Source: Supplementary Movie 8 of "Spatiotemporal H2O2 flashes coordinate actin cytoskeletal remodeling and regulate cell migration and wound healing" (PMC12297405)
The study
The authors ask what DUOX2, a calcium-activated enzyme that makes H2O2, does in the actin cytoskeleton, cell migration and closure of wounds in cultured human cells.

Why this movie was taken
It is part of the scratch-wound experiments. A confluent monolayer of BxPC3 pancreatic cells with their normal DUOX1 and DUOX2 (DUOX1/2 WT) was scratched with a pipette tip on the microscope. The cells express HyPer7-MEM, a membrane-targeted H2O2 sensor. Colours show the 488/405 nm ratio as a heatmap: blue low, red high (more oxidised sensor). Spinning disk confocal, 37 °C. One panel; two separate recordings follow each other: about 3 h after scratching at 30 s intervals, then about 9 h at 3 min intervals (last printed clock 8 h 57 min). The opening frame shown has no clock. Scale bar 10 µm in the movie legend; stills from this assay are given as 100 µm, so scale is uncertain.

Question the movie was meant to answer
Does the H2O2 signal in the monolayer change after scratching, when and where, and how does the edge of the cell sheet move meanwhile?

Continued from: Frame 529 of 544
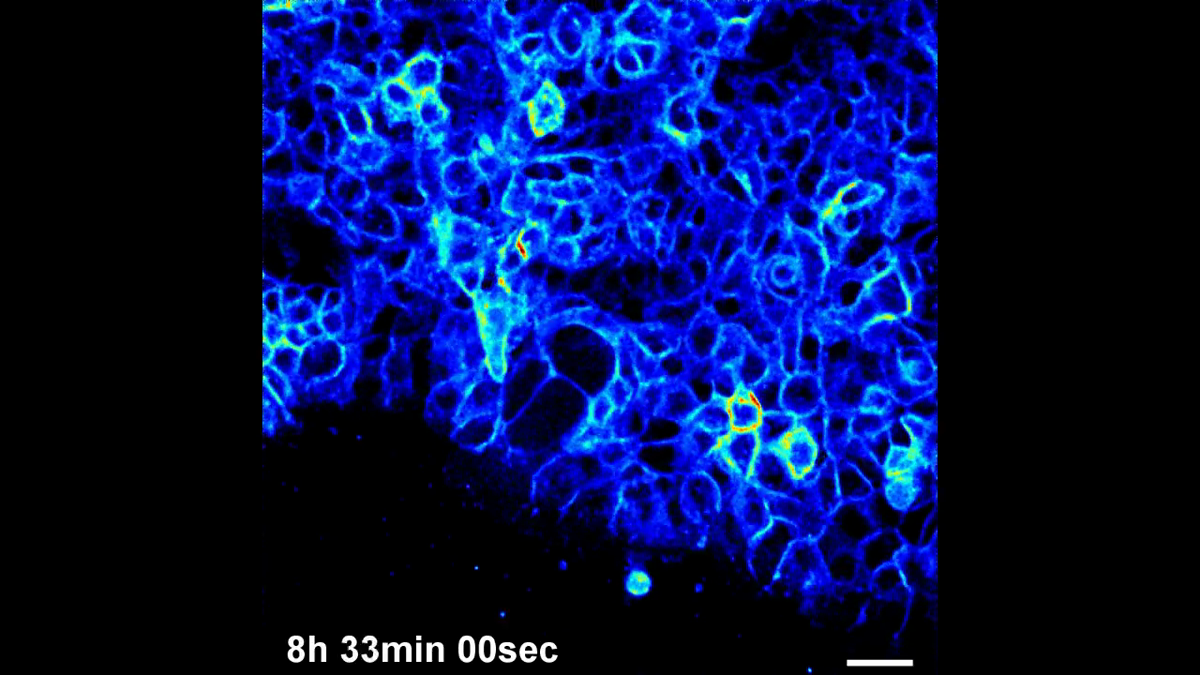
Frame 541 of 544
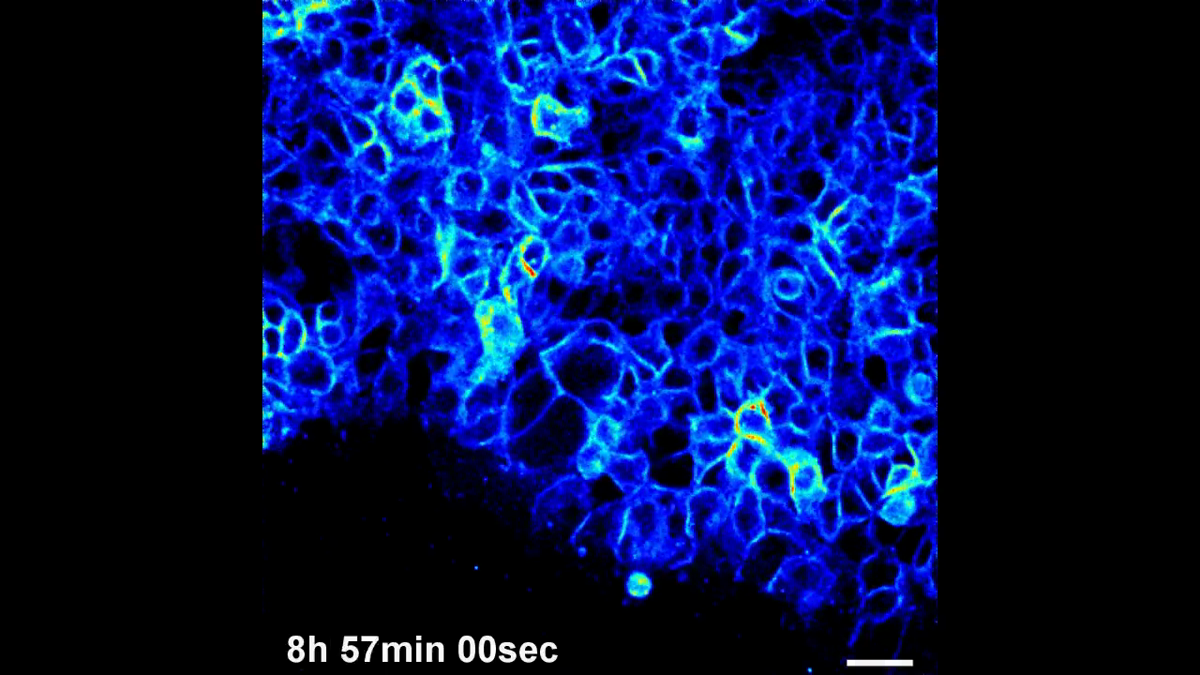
The sheet is still moving into the gap at 8 h 57 min, the last printed time, but the wound remains open: the margin has only regained, and in most places modestly passed, the line it held when this recording began. The large, low-ratio leaders and many deeper cells now shift by a similar one-third or so of a cell width, so coordinated migration fits better here than strong pulling by the leaders. The right-hand edge moves somewhat further, and its lamella reaches the loose sphere without visibly displacing it.

The oxidised cap loses its pointed wedge shape, broadening while its lower end spreads toward the far-left margin. That weakens my suggestion that it was squeezing along the leaders' flank.

In the right-hand cluster, HyPer7 oxidation opens from a full rim into separate arcs from about 8 h 51 min, and the formerly disc-like neighbour heats mainly along one contact. Behind the cap, the hot line shifts to the lower border of a small rounded cell. A deeper three-cell junction also sharpens. The late closure therefore proceeds with local, shifting redox patterns rather than a wound-wide H2O2 rise.

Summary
BxPC3 cells move as a mechanically coupled sheet: contractility pulls tissue back from the gap, while actin-driven lamellae and adhesion oppose it. DUOX2 is known to make H2O2 when calcium rises; HyPer7-MEM reports the balance between H2O2 supply and reduction.

In the first recording the sheet was nearly still for about 15 min, then recoiled, steadily from about 45 min, by about one cell width. It was still open and recoiling at 2 h 58 min, with oxidation persisting in a few edge cells. In the second, a different area, the sheet slid back by about five cell widths in the centre and right, stopping near 3 h on the left and 4 h 15 min on the right. Large, low-ratio edge cells meanwhile built and lost lamellae every 20 to 40 min until 3 h 15 min, then kept them. Deeper rows turned forward from about 4 h 15–40 min and the edge followed. By 8 h 57 min the margin had regained roughly its starting line; the wound was still open.

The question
Partly answered. H2O2 signal changes over time, but locally: sustained in some edge cells of the first area (frames 1–269), and scattered through edge and deeper cells of the second (frames 273–541). I saw no wave. Deeper rows of the first area brightened slowly and modestly, perhaps partly through focus. In the second, strongly oxidised contacts became scarce near the edge and deep between 0 h and 3 h 30 min, while it recoiled. The edge retracts first, then advances (frames 303–399 against 399–541), and advance brings no general oxidation.

The movie cannot show that scratching raised H2O2, because there is no pre-wound baseline and an early transient may have been missed. The displayed ratio may also follow sensor brightness: it does so closely in the study's single-cell movie, so thin lamellae and stacked contacts are uncertain. Nor can this movie assign the signal to DUOX. The companion brightfield movie does link motion to it: the wild-type gap widens for many hours before narrowing, whereas the DUOX1/2 knockout gap narrows without a widening phase, one field of each.

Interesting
1. *A long recoil precedes closure, and knockout cells skip it.* DUOX activity may sustain contraction, perhaps downstream of wound calcium. In keratinocytes, PIEZO1 at the wound edge drives local retraction that can last hours (PMC8577841). The recoil is certain; the mechanism is a guess. Myosin imaging, and catalytically dead DUOX2 in knockout cells, would test it.

2. *The reversal starts behind the edge.* Deeper rows move forward before the margin and in the centre move further, so followers probably start the advance, though the leaders' lamella had already stabilised. Followers also influence leaders in other epithelia (PMC6110746). Traction-force microscopy and laser ablation of leaders would separate pull from push.

3. *Lamellae cycle, with hot borders or contacts at several withdrawals* (near 1 h 33, 2 h 24 and 2 h 45 min; not at the partial one at 3 h 15 min). H2O2 may trigger withdrawal, follow it, or be mimicked by folded membrane. Faster imaging with a calcium sensor and an H2O2-insensitive HyPer7 control would decide. One cluster cell that rounds twice as its rim oxidises (about 6 h 51 min and 7 h 45 min) poses the same question.

